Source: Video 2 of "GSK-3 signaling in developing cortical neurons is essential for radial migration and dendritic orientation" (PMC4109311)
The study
The authors delete both GSK-3 genes (Gsk3a and Gsk3b) in newly born excitatory neurons of the mouse cerebral cortex and examine the neurons' position, shape and signalling.

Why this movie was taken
To watch living neurons in cortical slices; a companion movie shows control neurons. Gsk3a-null, Gsk3b-floxed (Gsk3a−/− Gsk3b loxp/loxp) mouse embryos were electroporated at E15.5 with Neurod1-Cre, which deletes Gsk3b in newly born neurons, and Z/EG, a reporter that makes EGFP after Cre recombination. Green therefore marks Cre-recombined cells; surrounding tissue is unlabelled. Brains were cut into 250 µm slices, cultured for 3 days and filmed by confocal microscopy; on average, 40 µm z-stacks were merged for each time point. Single panel. The printed clock runs from 0 to about 21 h 56 min; the caption says images every 45 min over 20 h, which does not fit the file's 90 frames, so the frame interval is unsure. No scale bar; the pial side is not labelled.

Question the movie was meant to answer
How do the shapes and positions of Gsk3-deleted neurons behave over time in the slice?

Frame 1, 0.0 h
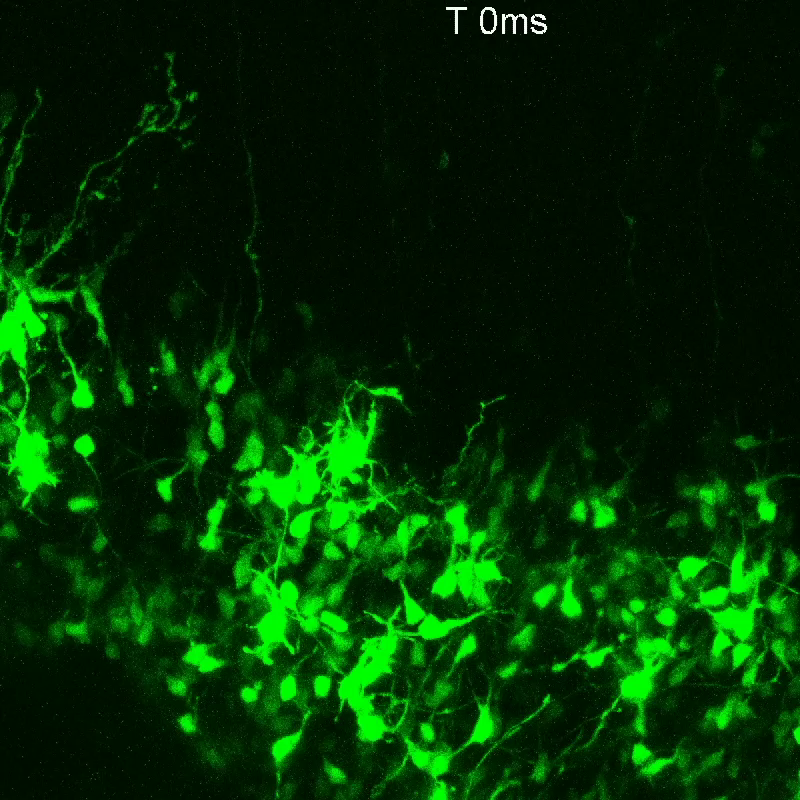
These are newly born excitatory neurons of the mouse cortex, labelled with EGFP because Neurod1-Cre recombined the Z/EG reporter; the same Cre should delete Gsk3b in cells already lacking Gsk3a. Normally such neurons pass through a multipolar stage beneath the cortical plate, putting out and retracting several short processes. They then become bipolar and climb along radial glial fibres toward the pia, the leading process extending first and the nucleus following. GSK-3 phosphorylates microtubule regulators, including doublecortin and CRMP2, so losing it could disturb both polarity and movement of the cell body. The movie asks whether the deleted neurons take on a migratory shape and advance.

At the start, after culture, most somata are crowded in a broad band, with almost none in the tissue beyond, which is probably the pial side. Many are rounded or, as the close-up shows, bear several processes in different directions; some are spindle- or teardrop-shaped with one dominant process. A few long processes reach into the cell-poor tissue, so outgrowth is not abolished. The brightest clusters merge several neurons through the projected depth, so their spiky outlines cannot be read as single-cell shapes. One frame cannot distinguish stalled neurons from slow ones.

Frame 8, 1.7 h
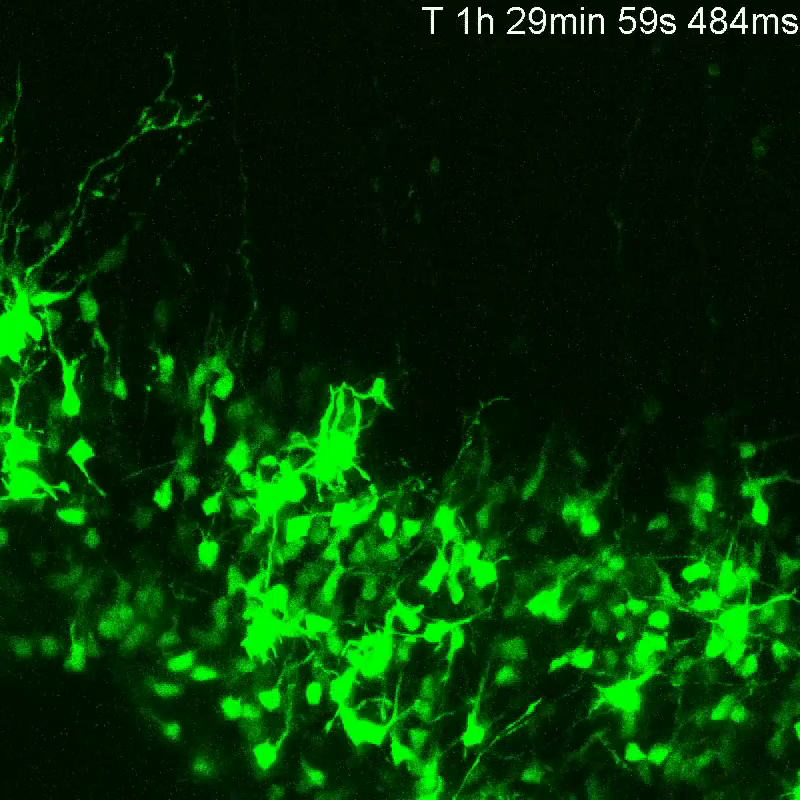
The deleted neurons are reshaping their processes much faster than they are relocating their cell bodies. In the first 1.5 h on the printed clock, the cluster at the band's outer edge comes to bear several longer, nearly parallel processes toward the cell-poor tissue. A side branch near their tips first lengthens, by 45 min, and then pulls back and thickens. Deeper, a triangular neuron loses its tapered process and rounds up beside a neighbour that keeps its long sideways process. Such cycles of extension and withdrawal need actin and microtubule turnover, so the cytoskeleton remains dynamic without GSK-3.

The somata have not advanced: most shift together with the stable long fibres, so this is mainly tissue drift, and the band's edge holds. Some teardrop-shaped neurons keep a process directed outward without the soma following. This would fit poor coupling between leading process and nucleus, but two 45-min steps are too short to rule out a normal pause.

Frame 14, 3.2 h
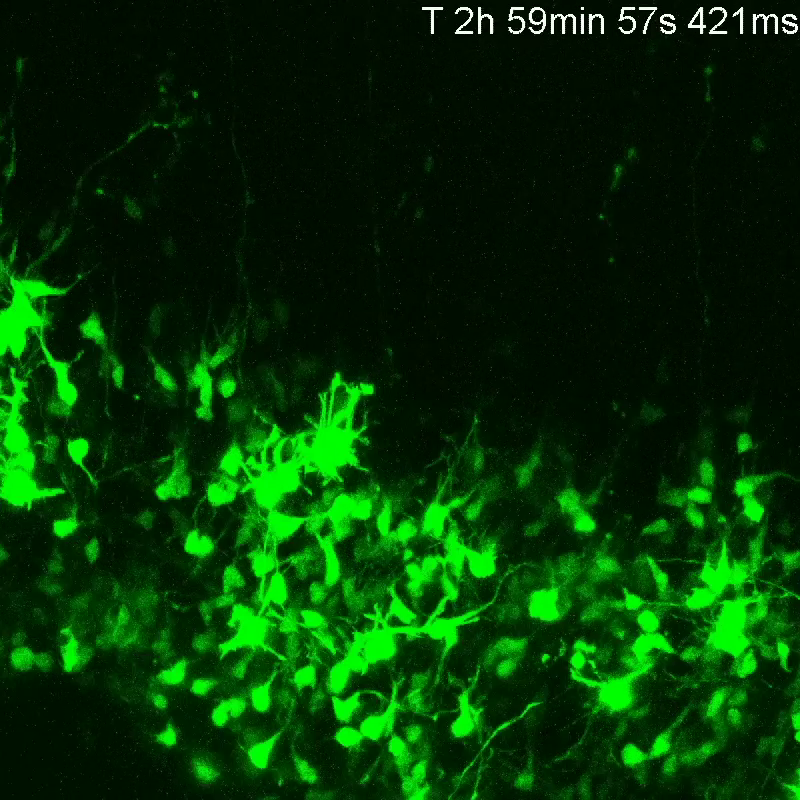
The deleted neurons keep rebuilding their processes while their cell bodies stay put, and one labelled cell seems to die. In the outer-edge cluster, the long parallel processes give way within 45 min to shorter spikes around one thick stem, then to a new comb of outward processes by 3 h. The adjoining cluster also grows a bristle of short processes. Such replacement suggests that many outgrowths are exploratory and none is being stabilised as a leading process, although overlapping cells prevent assigning each process to a neuron.

Polarity is not absent. One outer neuron keeps an outward process that now forks, and a deeper one keeps its long sideways process, which thickens and sprouts side branches. Yet their somata barely move beyond the shared tissue drift. About 3 h without clear advance strengthens the case for poor translocation, but a pause remains possible.

Deeper, a compact cell with one stout process, intact at 2 h 15 min, is replaced by a rounded body with small beads by 3 h, as in cell fragmentation. A large bright neighbour now extends a thick, curved process to it. That could be chance contact or debris uptake.

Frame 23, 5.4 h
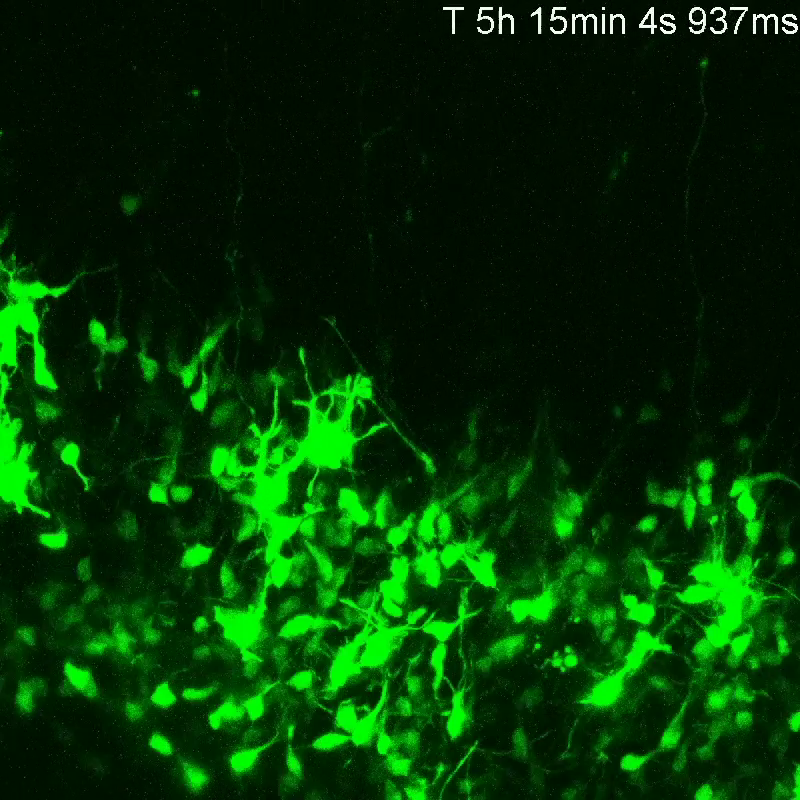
The deleted neurons can build longer, thicker processes and become polarised, but the cell bodies still do not follow. Over about 2.25 h on the printed clock, the bristle on the cluster adjoining the outer-edge cluster gives way to a few stout outward branches, while the outer cluster's comb opens into a sparser, branched crown. A straight, thin process also grows past the outer cluster, running obliquely with an enlarged, growth-cone-like end back toward the band. Its parent cell cannot be identified.

Deeper, a large neuron withdraws its curved process, is briefly star-shaped, then elongates behind one thick oblique process, its soma in place. A thinner process already ran along this line, and a neighbouring soma overlaps its far part. A second deep neuron trades a hooked process for a long, straight outward one, the normal preparation for climbing. Conversely, the long sideways process that had seemed stable shrinks to a short one. A teardrop neuron keeps its process pointing inward, away from the presumed pia.

Microtubules and actin probably still support outgrowth, but branch selection and nuclear pulling appear weak. With over 5 h without clear advance, a brief pause is less likely, though control neurons are needed for comparison.

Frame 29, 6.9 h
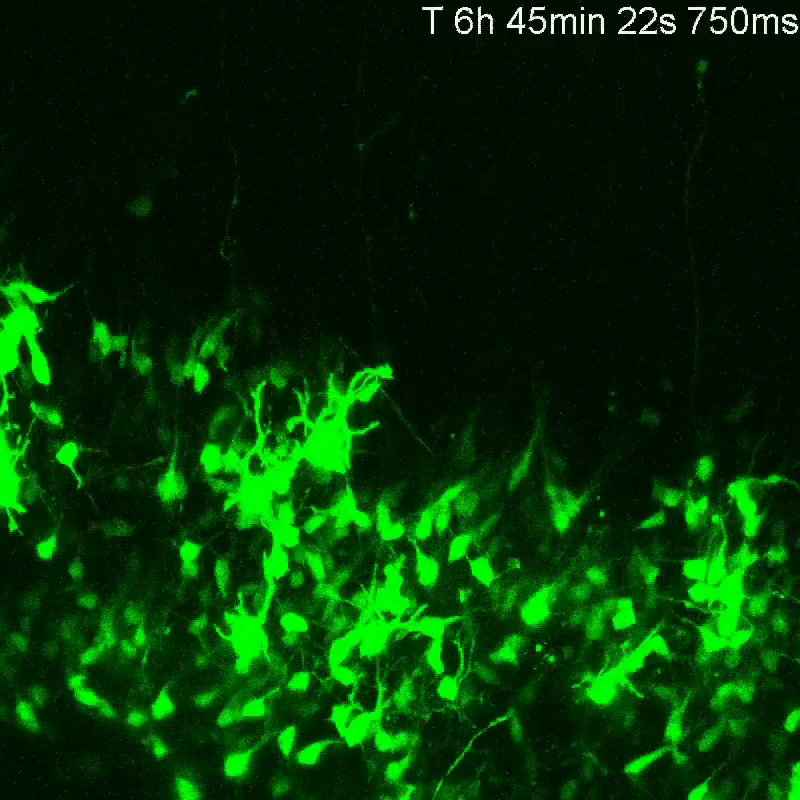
The deleted neurons are still selecting and discarding branches, but one of them now climbs. The deep neuron that had grown a long outward process shifts its soma outward by about one cell length over 1.5 h, mostly in the first 45 min, while its neighbours hardly move. Its inner end is drawn up, the soma becomes round, and the outward process stays attached throughout, so it is very probably one cell. Nuclear pulling is therefore possible without GSK-3, though rare here.

In the outer-edge cluster, much of the branched crown has given way to one stout, forked trunk, which extends farther outward while the soma below stays put. The thin oblique process loses its swollen end and most of its brightness, leaving a faint shaft; retraction or focal depth could explain this. Deeper, the thick oblique process persists but its neuron sprouts many side spikes, so a dominant process does not suppress branching. In other neurons, loss of branch suppression often accompanies disturbed microtubule control; that is a guess here.

Elsewhere, a cluster of small round bodies, probably fragments of a dead cell, dwindles. The band as a whole does not advance.

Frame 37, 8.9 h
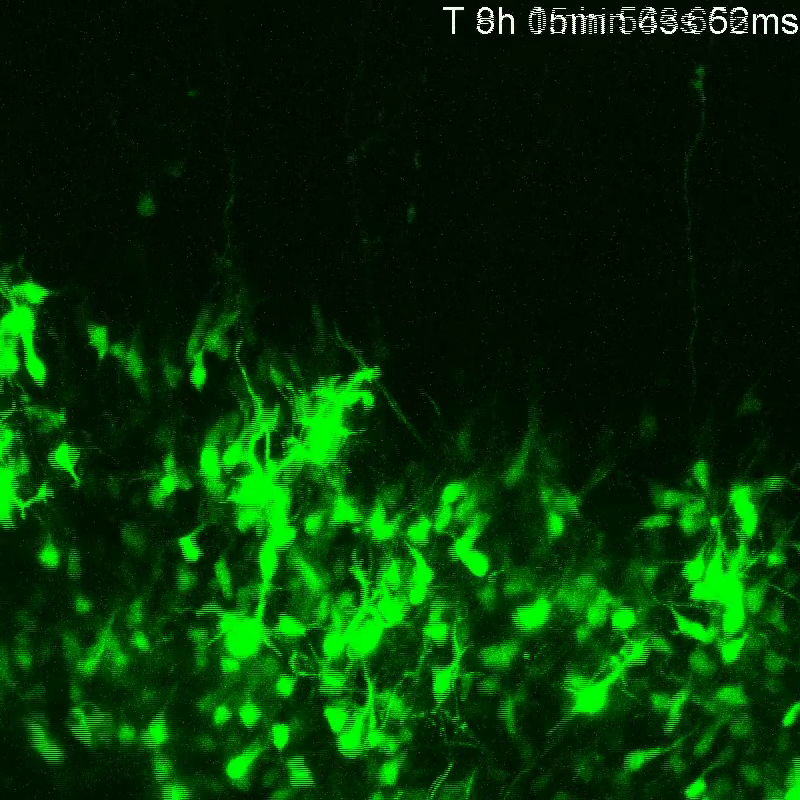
The deleted neurons can still make and withdraw processes without turning them into forward movement of the soma. At the outer edge, the cluster's side branch lengthens by 7.5 h on the printed clock, then is mostly withdrawn by 8.25 h, while its stout trunk persists. The adjoining cluster instead extends a branch farther outward.

Deeper, the neuron that had just climbed stops. It keeps an outward process but surrounds its soma with fine sideways and inward branches, so its polarity weakens as its movement ends. In migrating cortical neurons generally, multipolar shape goes with erratic rather than radial movement (PMC4231986). Its neighbour, which long kept a sideways process, loses its thick link to the adjacent group, becomes compact and sends a long, thin oblique process inward, the wrong way for climbing. A large multipolar cell briefly grows a thick, branched side arm, then keeps mainly its outward process and fine spikes. None of these somata clearly advances.

Polarity is therefore attempted but not held, probably because microtubules are not stably organised in one process or coupled to the nucleus. The last frame blends two time points, so its doubled edges are not new branches.

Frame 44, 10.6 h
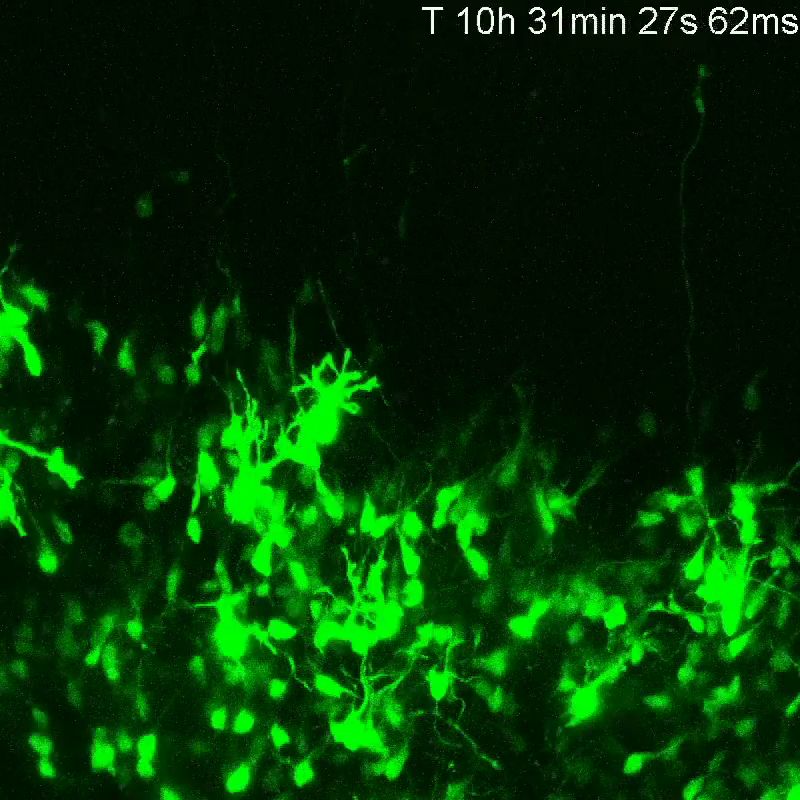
The deleted neurons still convert between multipolar and polarised forms, but none of their somata clearly advances. A blocky body inward of the outer clusters looks long, with a thin outward process, by 9 h 46 min on the printed clock. By 10 h 31 min it has resolved into two somata, a slim one with the outward process and a round one just inward of it. These were probably overlapping neurons that separated, so the slim cell's apparent step outward need not be migration.

Most neurons only remodel. The outer-edge cluster's hooked trunk tip first curls into a loop, then bursts into a crown of short branches, so the "persistent" trunk was not a committed leading process. Deeper, the thick outward connection above a large multipolar neuron thins and disappears, leaving mainly sideways processes. The neuron that climbed earlier now has long, winding branches directed inward, away from the presumed pia. Unstable selection of one process, probably from misregulated microtubules, would explain this. The band's edge holds.

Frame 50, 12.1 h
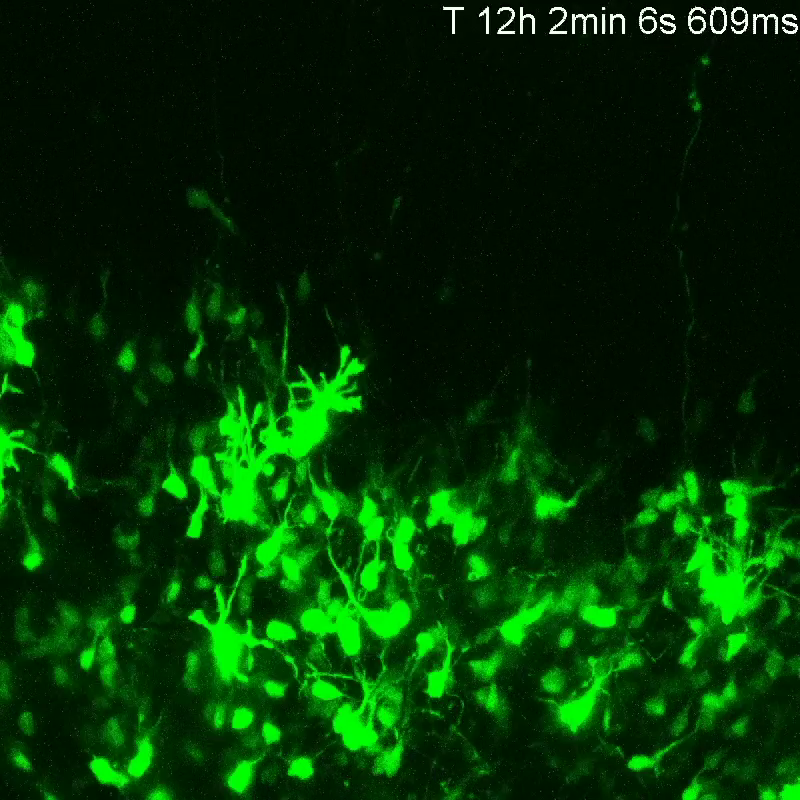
The deleted neurons go on exchanging one set of processes for another, again without carrying their somata outward. The large multipolar neuron inward of the outer clusters loses its fine sideways process by 11 h 16 min on the printed clock, keeping a stubby outward one. By 12 h 2 min it bears two thick, blunt or forked arms that diverge outward, yet its soma stays put. Two competing arms suggest that no single leading process wins, perhaps because microtubules are stabilised in several at once.

In mid-band, a short, forked process above a group of rounded somata lengthens outward in the second step and meets, or overlaps, a slender neuron. Deeper, the long, winding inward branches are largely gone by the last time point, leaving beaded remnants, while a stout outward process stands on the same neuron; focal depth may contribute. The outer crown bunches, then spreads again, so it is not stable either.

In the cell-poor tissue, a rounded body vanishes as a faint one nearby gains a long inward process. The latter then becomes rounder and shifts by about one soma length, partly inward. A neuron pulling itself along that process, or a change of depth, could explain this; either way, it is not advancing toward the presumed pia.

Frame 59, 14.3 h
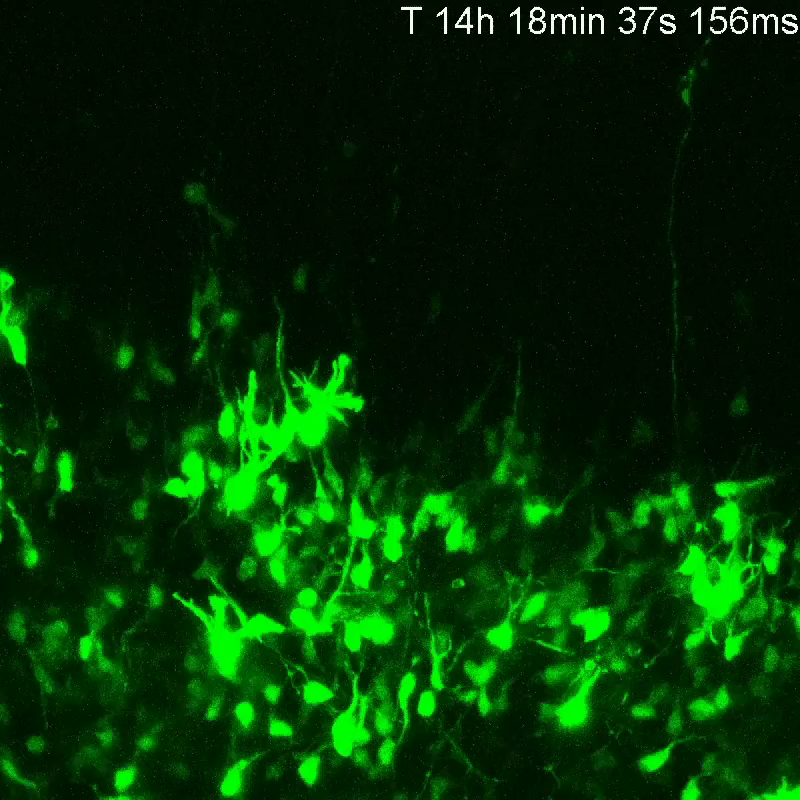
The deleted neurons can move their somata, but here the clear movement is in the wrong direction. A deep, rounded neuron with an inward process travels about two soma lengths away from the presumed pia between 12 h 2 min and 14 h 18 min on the printed clock, while neighbours shift by less than a quarter of a length. Multipolar neurons normally wander in any direction (PMC4231986), so this fits failure to orient better than failure of nuclear movement alone. Beside it, the spiky neuron that climbed earlier slips partly back inward, then shows a long outward process, though a second cell may overlap it.

Elsewhere, even the thickest processes are rebuilt while somata hold position. The large multipolar neuron curls one outward arm into a hook by 12 h 47 min and extends a long, thick arm inward and sideways by 13 h 33 min. By 14 h 18 min that arm is gone and diverging outward arms have returned. A process this thick probably contains microtubules, so neither its direction nor its stability seems well controlled.

In mid-band, the forked process above a group of rounded somata thins to a beaded strand, then a stout, straight process appears nearby, though its parent is unclear. The band's edge holds, and the faint outlying body stays put.

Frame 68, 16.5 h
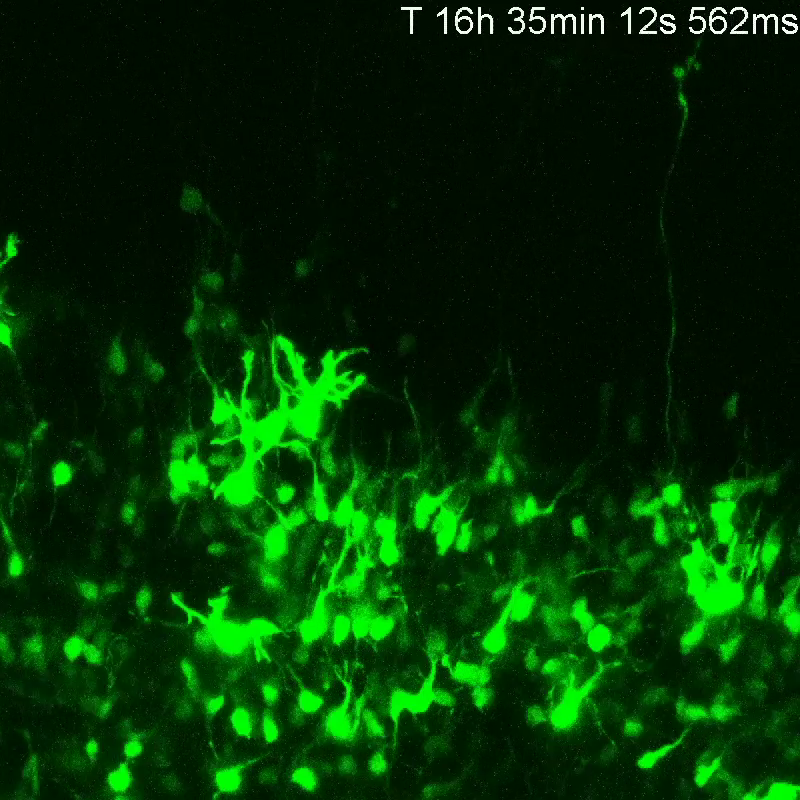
The deleted neurons keep changing polarity, and the large multipolar neuron changes shape without clearly relocating. Its two outward arms bow toward each other by 15 h 4 min on the printed clock. They become shorter and blunter by 15 h 49 min, when a thick, tapering inward process appears. By 16 h 35 min that process is gone, and the soma has drawn up its inner end and flattened sideways. This could reflect actomyosin contraction at the rear, but the centre of the soma shifts by less than a third of a small neuron's length, so it is not nuclear translocation.

In mid-band, the stout oblique process whose parent was unclear now seems to arise from a tapered soma at its inner end, where rounded bodies lay before. This neuron looks polarised, yet its soma does not climb. The outer-edge cluster grows longer, hooked branches, and a thick arched process now links it visually with a deeper neuron, perhaps only by overlap. Deeper, the neuron that had moved inward comes to lie against its spiky neighbour, and the two now look like one bent cell. Outgrowth remains vigorous, while the band's edge holds.

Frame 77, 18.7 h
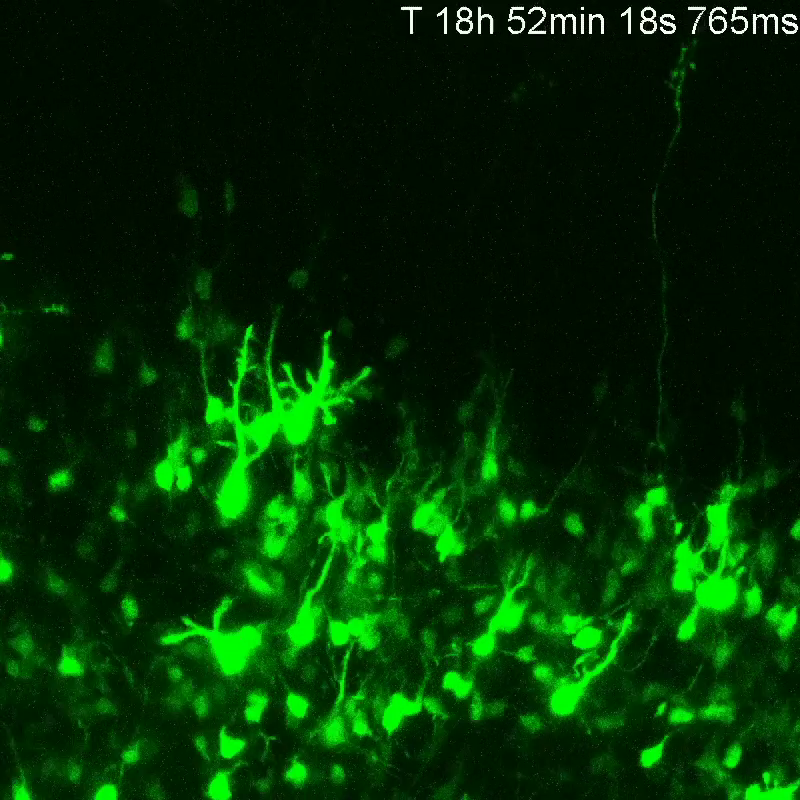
The deleted neurons are, in several places, consolidating on one outward process, but this still does not move the soma far. By 18 h 52 min on the printed clock, a deep neuron has replaced its fan of thin branches with one long outward stem. Another has lengthened its thick oblique process while shedding most side branches; its soma rises by about half a cell length, only regaining ground lost earlier. The tapered mid-band neuron keeps its process throughout, yet its soma does not climb and ends slightly farther inward. Branch selection is therefore slow and unreliable rather than absent, and the weaker step is probably pulling the nucleus along.

The large multipolar neuron withdraws its flattened side by 17 h 21 min and becomes compact, with a branched sideways arm and an outward one. Its soma ends no farther outward. At the outer edge, the arched link disappears. A large soma there first puts out two inward processes, then withdraws them and becomes teardrop-shaped with a stout outward fork. It looks polarised, but its centre stays where it was. The band's edge holds.

